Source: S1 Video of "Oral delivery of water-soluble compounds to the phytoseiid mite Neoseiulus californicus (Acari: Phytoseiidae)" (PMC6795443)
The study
The authors test ways of giving dissolved compounds by mouth to predatory mites: soaking them, offering soaked spider mite prey, offering a droplet, or offering saturated filter paper. A tracer dye in the solution is used to check uptake.

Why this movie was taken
It illustrates the droplet set-up with adult female N. californicus. A single 1-µL droplet of 10% (w/v) Brilliant Blue FCF in water sits on the inner surface of a closed 0.5-mL polypropylene tube (on the cap, in the methods); it is the large dark disc in the frames. The mites are small, pale and free to walk. The dye is blue; blue seen inside a mite's body is read as dye in the alimentary canal. It is a single colour view, played at normal speed (30 fps). No clock or scale bar is visible. The starvation time of these mites and the time since they were put in the tube are not stated for this movie.

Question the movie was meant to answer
How do adult females behave around the droplet, and do they take up the solution?

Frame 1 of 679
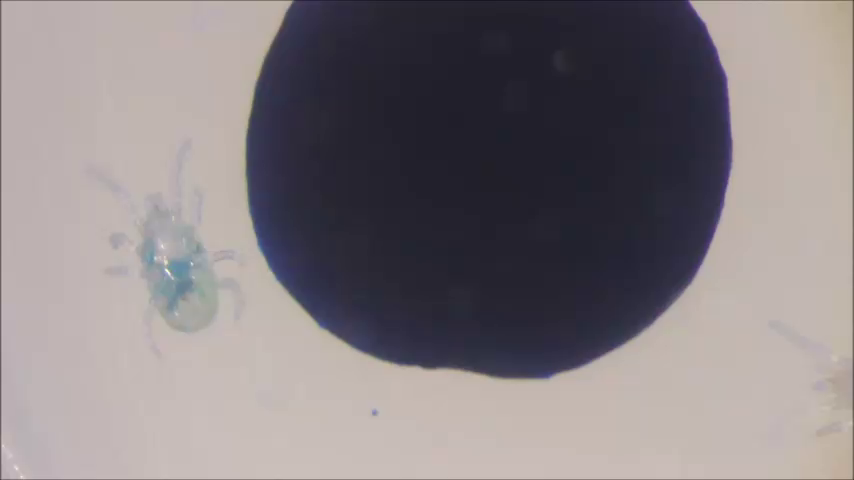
The system is an adult female predatory mite choosing whether to drink free water. Phytoseiids are eyeless fluid feeders. From other work, they normally pierce prey with their chelicerae and draw the liquefied contents in with a muscular pharynx, which passes them to a midgut with blind side pouches (caeca). The first pair of legs serves mainly as feelers, with touch and chemical sensilla near the tips, while the palps test food at the mouth. The droplet offers liquid with no prey around it, so the experiment asks whether females find it, bring their mouthparts to it and swallow, with Brilliant Blue marking what enters the gut.

At this moment one female stands beside the droplet without touching it, her forelegs stretched ahead and her mouthparts away from the liquid. She already carries dye: it is concentrated in irregular, branched patches in mid-body, with a fainter tint behind, a pattern that fits midgut and caeca better than a smear on the cuticle. She therefore probably drank before filming began, so her dye alone cannot count as uptake during this movie. A second mite, only partly in view on the other side, shows no obvious dye in its visible part. Neither is drinking yet.

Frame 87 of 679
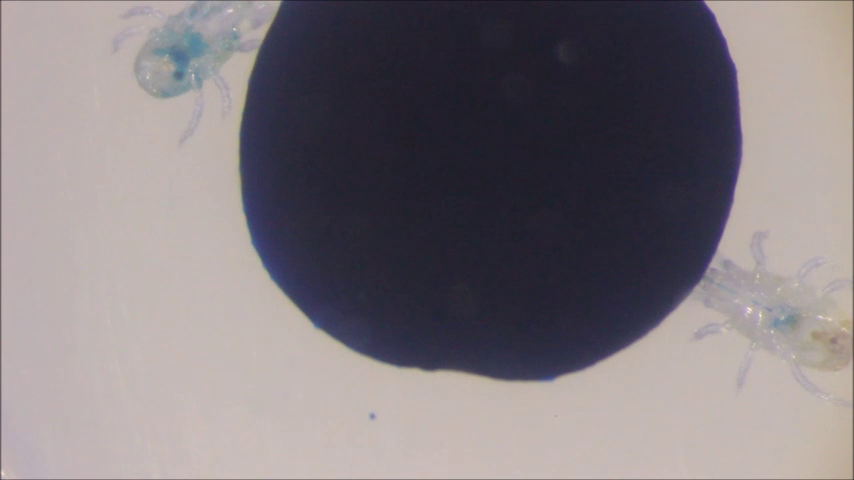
The second female is drinking, and her gut fills as we watch. She walks straight in with her forelegs leading, has her mouthparts at the droplet's edge about one second into the movie, and then holds her stance. Dye enters behind her mouthparts at about 1.2 s as a short swelling, and this first slug runs back along the midline, reaching the end of the line by about 1.6 s. From about 2.0 s dye collects in mid-body, and its patch keeps growing to 2.9 s while further slugs follow roughly every quarter of a second. She showed no obvious dye before contact, so this is uptake during the movie, and the rearward-moving slugs fit swallowing rather than cuticle staining or a slow seep. Probably the pharynx is pumping liquid through the narrow oesophagus into the midgut. The dye merges with a small brownish patch of older contents in mid-body, but the brownish hind-body contents remain undyed.

The first female walks forward alongside the droplet, then turns her front end toward it. Her mouthparts are out of view, and since she was already dyed, renewed drinking is unproven.

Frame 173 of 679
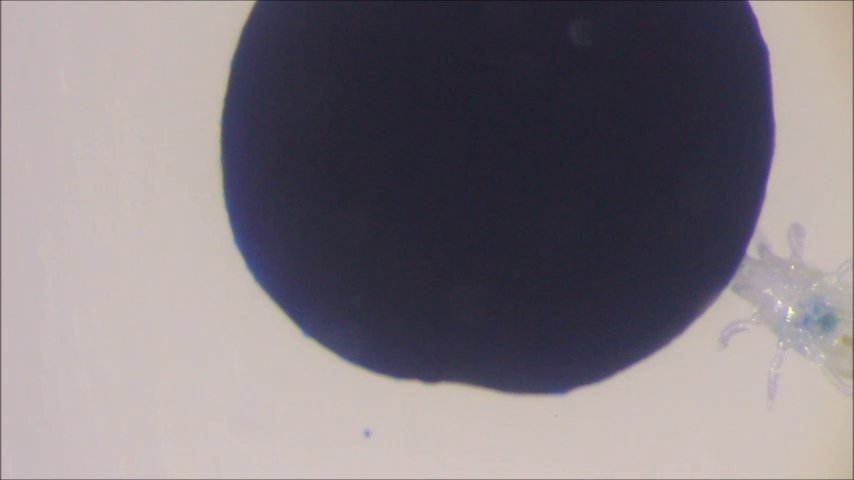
The second female swallows in rapid pulses grouped into bouts, and her midgut keeps filling. In bouts at about 3.0-3.8 s and 4.3-5.2 s, a dyed, spindle-shaped swelling just behind her mouthparts fills, and slugs pass back from it along a thin thread, about three to four times per second. The swelling is probably the pharyngeal lumen: dilator muscles would widen it to suck in liquid, then its closure would push the liquid down the oesophagus. Between the bouts her front body is almost clear of dye, although her mouthparts stay at the edge, so she can stop the pump without leaving.

At 5.2-5.4 s she backs off briefly with a dark tip of liquid held at her mouth, then presses in again by 5.7 s with no dyed line yet behind the mouthparts.

The mid-body dye becomes darker and lobed, and its visible area roughly triples, far more than the slight increase in magnification explains. Solution is therefore accumulating in the midgut, perhaps entering the bases of the caeca.

The first female moves out of view, hind end last, so whether she drinks remains unknown.

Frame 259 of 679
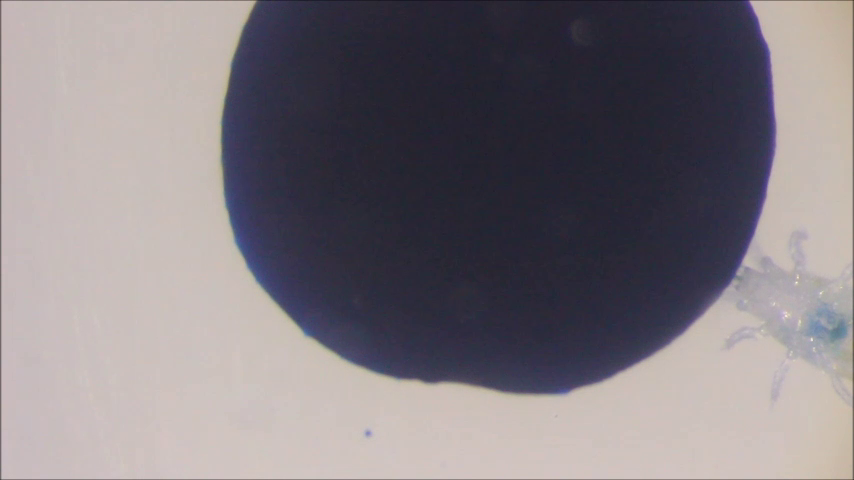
The second female keeps drinking, but in bouts: she swallows strongly, breaks off, then returns to the same place. The pause in the last note was not the end of the meal, because from about 5.8 s to 6.3 s the dyed spindle refills and empties repeatedly. At 6.4 s she has already lifted off the droplet while the last slug is still travelling back along her midline. Liquid therefore moves on without contact with the drop, which fits her own muscles driving it rather than capillary flow.

By 6.8-7.0 s she has drawn back clearly, with her mouthparts roughly a quarter of a body length from the edge and her forelegs lifted and spread. A small dark tip remains at her mouth, probably liquid held between the mouthparts. Backing off may let her clear or reposition them, though this is a guess.

She is back at the edge by about 7.4 s, but this contact brings only faint dye behind the mouthparts and a thin line toward the mid-body at 8.1 s, so she takes in much less than before.

The midgut dye ends broader and more merged, a modest gain that her shifting posture makes hard to measure. Her hind body is mostly out of view, so further spread cannot be judged.

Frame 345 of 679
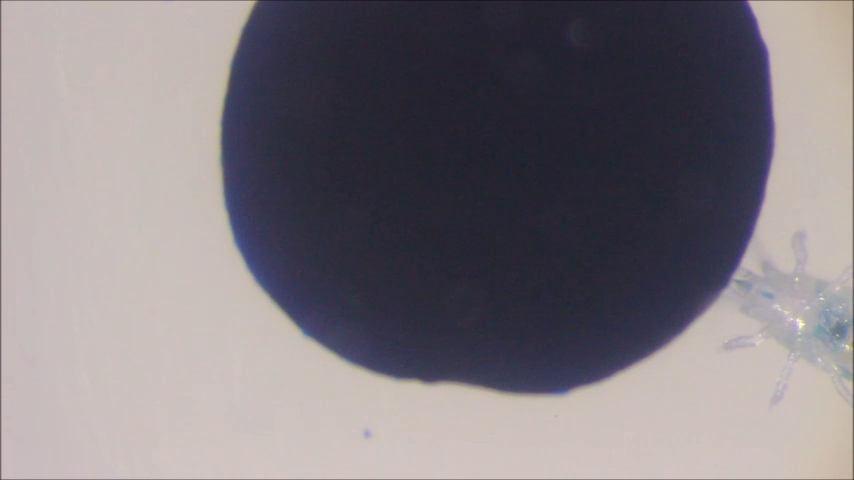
The second female keeps drinking in short, separated bouts, and solution now shows in her flank. Dye fills the front of her gut at about 8.7-9.1 s, again from 9.9 s to about 10.6 s, and again from 11.2 s. After the first bout she backs off: at 9.1-9.5 s her mouthparts are off the edge, and they return by about 9.6 s. In the gap before 11.2 s she is back in sharp focus and her front body is clear while her mouthparts stay at the edge, so the pump itself has paused.

At 9.1 and 11.5 s, just as she lifts off, the dye forms two pieces, one at the mouth and a separate slug further back. The rear piece is probably a gulp being squeezed toward the oesophagus. The front piece may be only liquid left between the mouthparts, though closure of the front of the pharynx would also separate them.

The mid-body patch stays strongly dyed with no clear gain. By about 10.9 s, however, a dyed streak lies along her flank near the base of the last leg, where none was visible earlier. Solution has therefore probably moved from the central midgut into a caecum within about ten seconds of her first sip, while the brownish hind contents stay undyed.

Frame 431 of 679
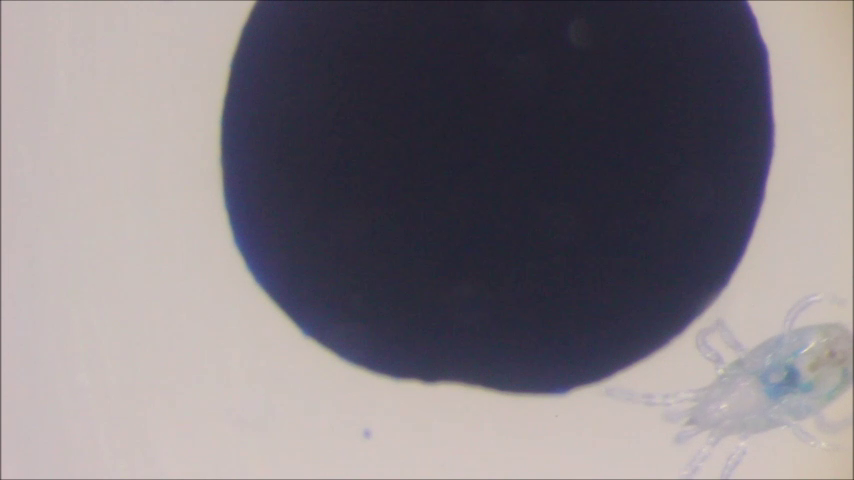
The second female breaks off her drinking bout, tests another stretch of the edge, then leaves it. By about 12.0 s her mouthparts are off the liquid and her forelegs are spread. She shifts along the droplet and has her mouthparts back at the edge by 12.9 s, but no dyed spindle or thread appears behind them, so renewed swallowing is unproven. She draws back at 13.4 s, and by 13.9 s has swung her front end around to walk beside the droplet with her forelegs stretched ahead.

Her front body is now clear of dye, which fits an emptied pharynx and oesophagus, while the midgut holds a strong, lobed patch around a paler centre. A fainter tint runs back along her flanks beside the brownish hind contents, so solution has probably entered the caeca. Mixing by gut-wall or body-muscle contractions could spread it. Why she stopped is unclear: partial satiation is possible, but she may only be changing sites.

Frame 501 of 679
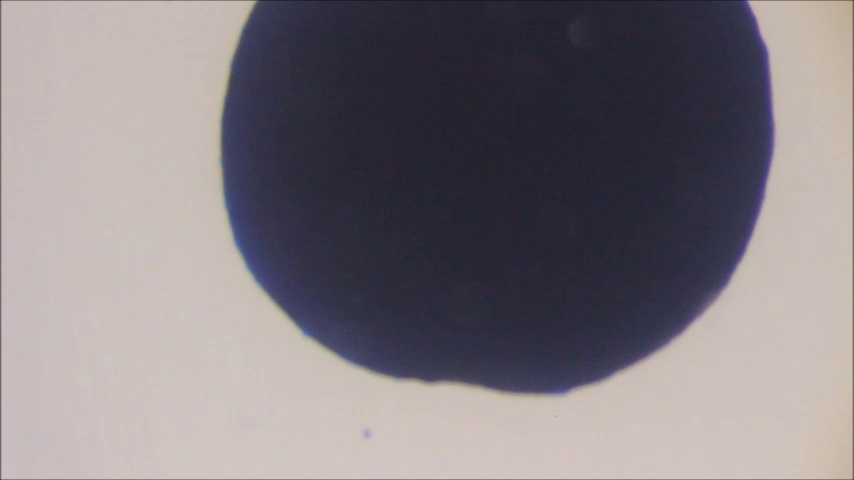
The second female ends her visit and walks away carrying the dye in her gut. She passes close beside the droplet with her forelegs probing ahead, but does not stop or put her mouthparts to it, and from about 15.1 s she veers away, leaving view by 16.3 s. Passing the liquid without drinking favours a lowered drive to drink over mere site-changing, though disturbance or ordinary wandering could also explain it.

Her whole hind body is visible at about 14.7 s: strong dye fills the lobed mid-body patch, and a fainter streak runs along one flank almost to her rear. This strengthens the case that solution has entered a midgut caecum. The brownish contents, probably residue of earlier food, remain undyed, so mixing is incomplete. Her front body stays clear, with no sign of regurgitation.

The droplet has not visibly shrunk, as expected if she took only a few nanolitres of its 1 µL.

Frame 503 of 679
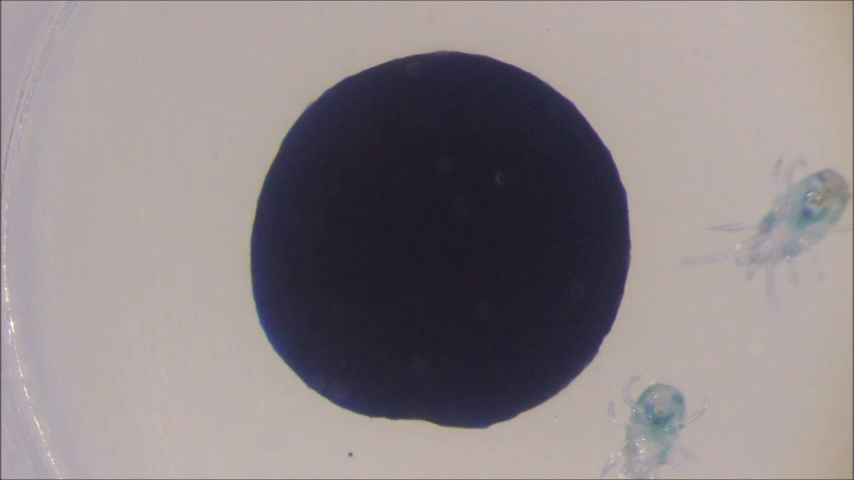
Both females in view now carry swallowed dye, and neither is drinking. Their sudden appearance is not walking: the recording has been cut to a wider view, with an unknown time gap. The droplet's unchanged edge notch and the same nearby speck suggest it is the same drop, so its smaller apparent size is no evidence of consumption.

One female faces the droplet with her forelegs stretched toward it and her mouthparts well short of it, so she is probably searching by touch and chemical cues. She has a dyed mid-body patch beside undyed brownish hind contents, resembling the second female, though identity cannot be carried across the cut. The other has her rounded hind end toward the droplet. Her dye extends through much of the hind body as separate darker spots in a paler tint, with a further dyed streak toward the front. This fits solution distributed among midgut and caeca and held there away from the droplet, rather than a film on the cuticle.

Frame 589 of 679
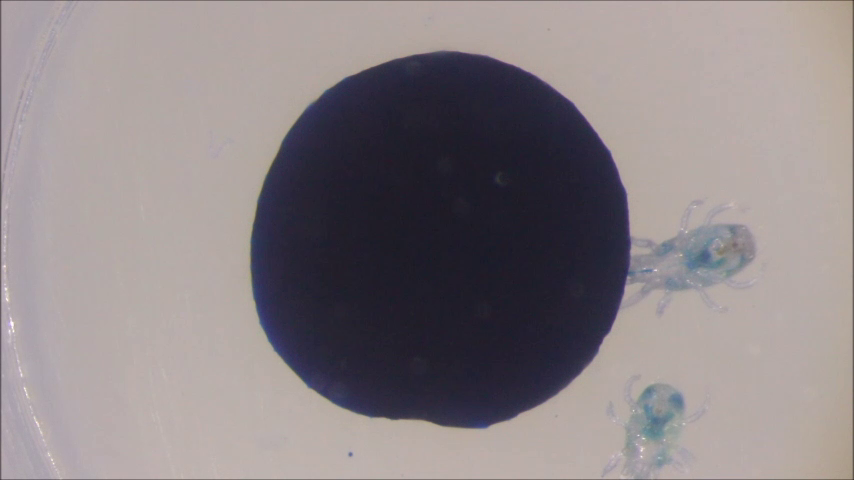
The dyed female drinks again, so carrying solution in the gut does not by itself stop a mite from drinking. Her leading foreleg reaches the droplet's edge at about 17.2 s and her mouthparts are pressed to it by about 18.0 s, which supports the earlier reading that she was searching with her forelegs.

Dye enters behind her mouthparts at about 18.3 s, within about half a second of mouth contact. By 18.6 s it is a separate slug behind the mouth piece, and by 18.8 s a thin streak reaches the midgut. The front clears by 19.1-19.3 s and has refilled in two pieces by 19.6 s, so the pharynx is probably loading and then emptying down the oesophagus. Her midgut dye rises slightly, by roughly a fifth, though small changes of posture limit this estimate.

Paired dyed patches near her leg bases, both present before contact, are probably front caeca; another predatory mite of the same order, Pergamasus, has paired front and rear caeca (PMC5602048).

The other female stands almost still, facing away, and does not drink. Yet her dye shifts inside her: a spot near her rear and the front of her mid-body patch darken while a streak further forward fades. Gut-wall contractions probably move the contents, as midgut peristalsis does in ticks (PMC5602048).

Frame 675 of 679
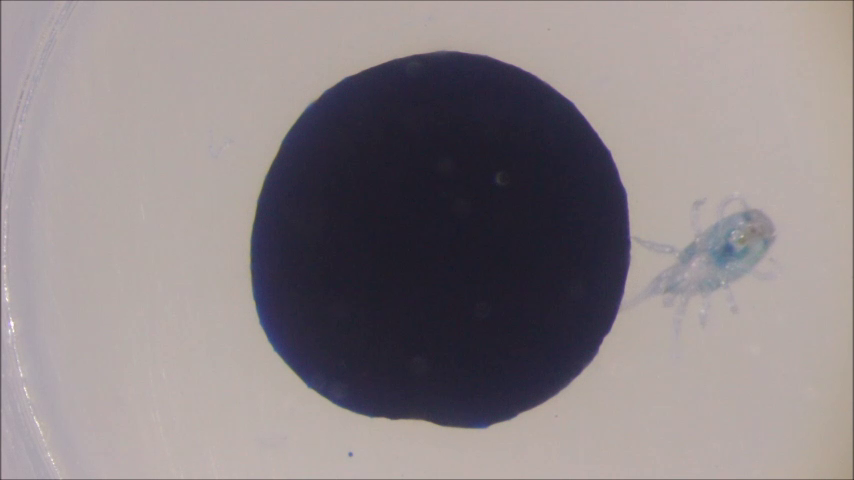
The dyed female completes more gulps, then withdraws while still swallowing the last one. Her second bout ends at about 20.2 s, when a streak runs back toward the midgut. Her front body is clear at 20.6 s, refills at 20.7-21.0 s, sends a thin line to the midgut at about 21.1 s, clears by 21.5 s and refills again from 21.8 s. Since reaching the droplet she has thus swallowed in bouts starting a little over a second apart, with only small shifts of her body, so the pumping comes from inside her.

From about 22.0 s she lifts off with dye still in the pharynx, and by 22.3 s that slug has moved back toward the midgut although her mouthparts are clear of the edge. She pushes liquid down without the droplet's help. Her mid-body patch shows no further clear gain, so these gulps are probably small beside what it already holds. By 22.5 s her body has swung round and her front body is nearly clear of dye, but one foreleg and a second-pair leg still reach toward the droplet, so she may be pausing or changing sites rather than sated.

The other female, still for most of this scene, walks off head first from about 20.8 s without drinking, keeping her dye.

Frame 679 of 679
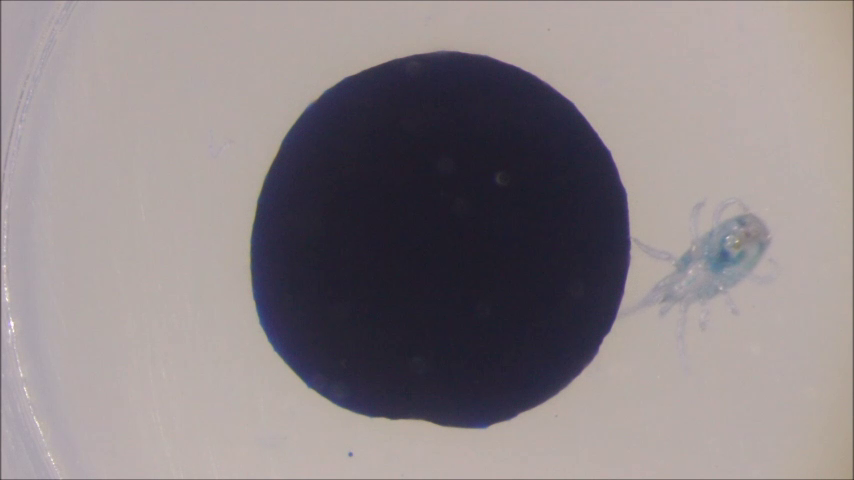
The female stays off the liquid but in touch with it, and the movie ends before she either drinks again or leaves. In this last eighth of a second or so, her body shifts slightly along the droplet's edge while one foreleg and a second-pair leg still reach to it; her other foreleg points away. This is only a small movement, but it suggests she is still exploring by touch and chemical cues rather than abandoning the drop. Her mouthparts remain clear and no dyed line lies behind them, so no new gulp has begun. The midgut patch and flank tint are unchanged, as expected over so short a time, and the brownish hind contents remain undyed.

Across the movie, the strongest evidence of uptake is the second female of the first scene, whose gut acquired dye while she drank. The final female's repeated gulps support it. The movie does not show how much either swallowed, nor what later happens to the solution.

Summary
Adult female mites feel ahead with their forelegs, place their mouthparts at the droplet and swallow in gulps; the midgut stores the liquid. The first female already carries dye at frame 1. The second, with no obvious dye beforehand, reaches the edge at about 1 s; dye enters her mouth at about 1.2 s and collects in her mid-body from about 2.0 s. Until about 11.5 s, a dyed swelling behind her mouthparts fills and clears in bouts, at three to four gulps per second in the early ones, probably as the pharynx pumps liquid down the oesophagus. Between bouts she pauses at the edge or backs off briefly (about 5.2, 6.5-7.2 and 9.1-9.5 s). Dye shows in her flank by about 10.9 s, probably in a caecum. She breaks off at about 12 s, retests the edge without visible swallowing and leaves by about 16 s. After a cut at about 16.7 s, two dyed females are in view. One presses her mouthparts to the droplet by about 18.0 s, gulps from 18.3 to 22.3 s in bouts a little over a second apart, then withdraws but keeps a foreleg and a second-pair leg reaching to the liquid. The other stands still while dye shifts inside her gut, then walks away without drinking.

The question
The movie answers clearly that females can drink from the droplet and take up the solution. The best evidence is the second female: no obvious dye in her visible part at frame 1, dye entering from the front by frame 37, and a dyed midgut at frames 87, 259 and 431. The dyed slugs behind the final female's mouthparts from frame 549 support this. Behaviour is answered partly: females approach with forelegs leading, drink in bouts, pause, back off and return, change position and leave, but some stay near without visibly drinking. The few animals, the cut and the unknown starvation history mean the movie cannot give the proportion that drink, meal size or typical drinking time.

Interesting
1. Dyed slugs split from the liquid at the mouth and move rearward, sometimes while the body stays still at the edge and sometimes after the female has lifted off (about 6.4 and 22.2 s). Muscle-driven, pulsed swallowing is therefore fairly certain. Valve-like closure at the front of the pharynx, making each gulp one-way, is a guess. High-speed, high-magnification imaging could time each part and test whether the rate falls as the gut fills.

2. Dye merges with a small brownish patch in mid-body and reaches the flank within about ten seconds of the first sip, while the brownish hind contents stay undyed. New liquid may enter the midgut and caeca before mixing with older residue, or the hind residue may lie in a separate compartment. The uneven pattern is clear, its cause uncertain. Dye also shifts within a female that stands still, so gut contractions may do the mixing. Time-lapse after a brief drink, with sectioned guts, could separate these.

3. An already dyed female drinks again, while another dyed female leaves. Drinking drive may depend on water deficit or gut filling, but chance or disturbance could explain this; confidence is low. Tracking marked mites after controlled starvation and humidity, offering plain or dyed water and measuring dye per mite, would test it.

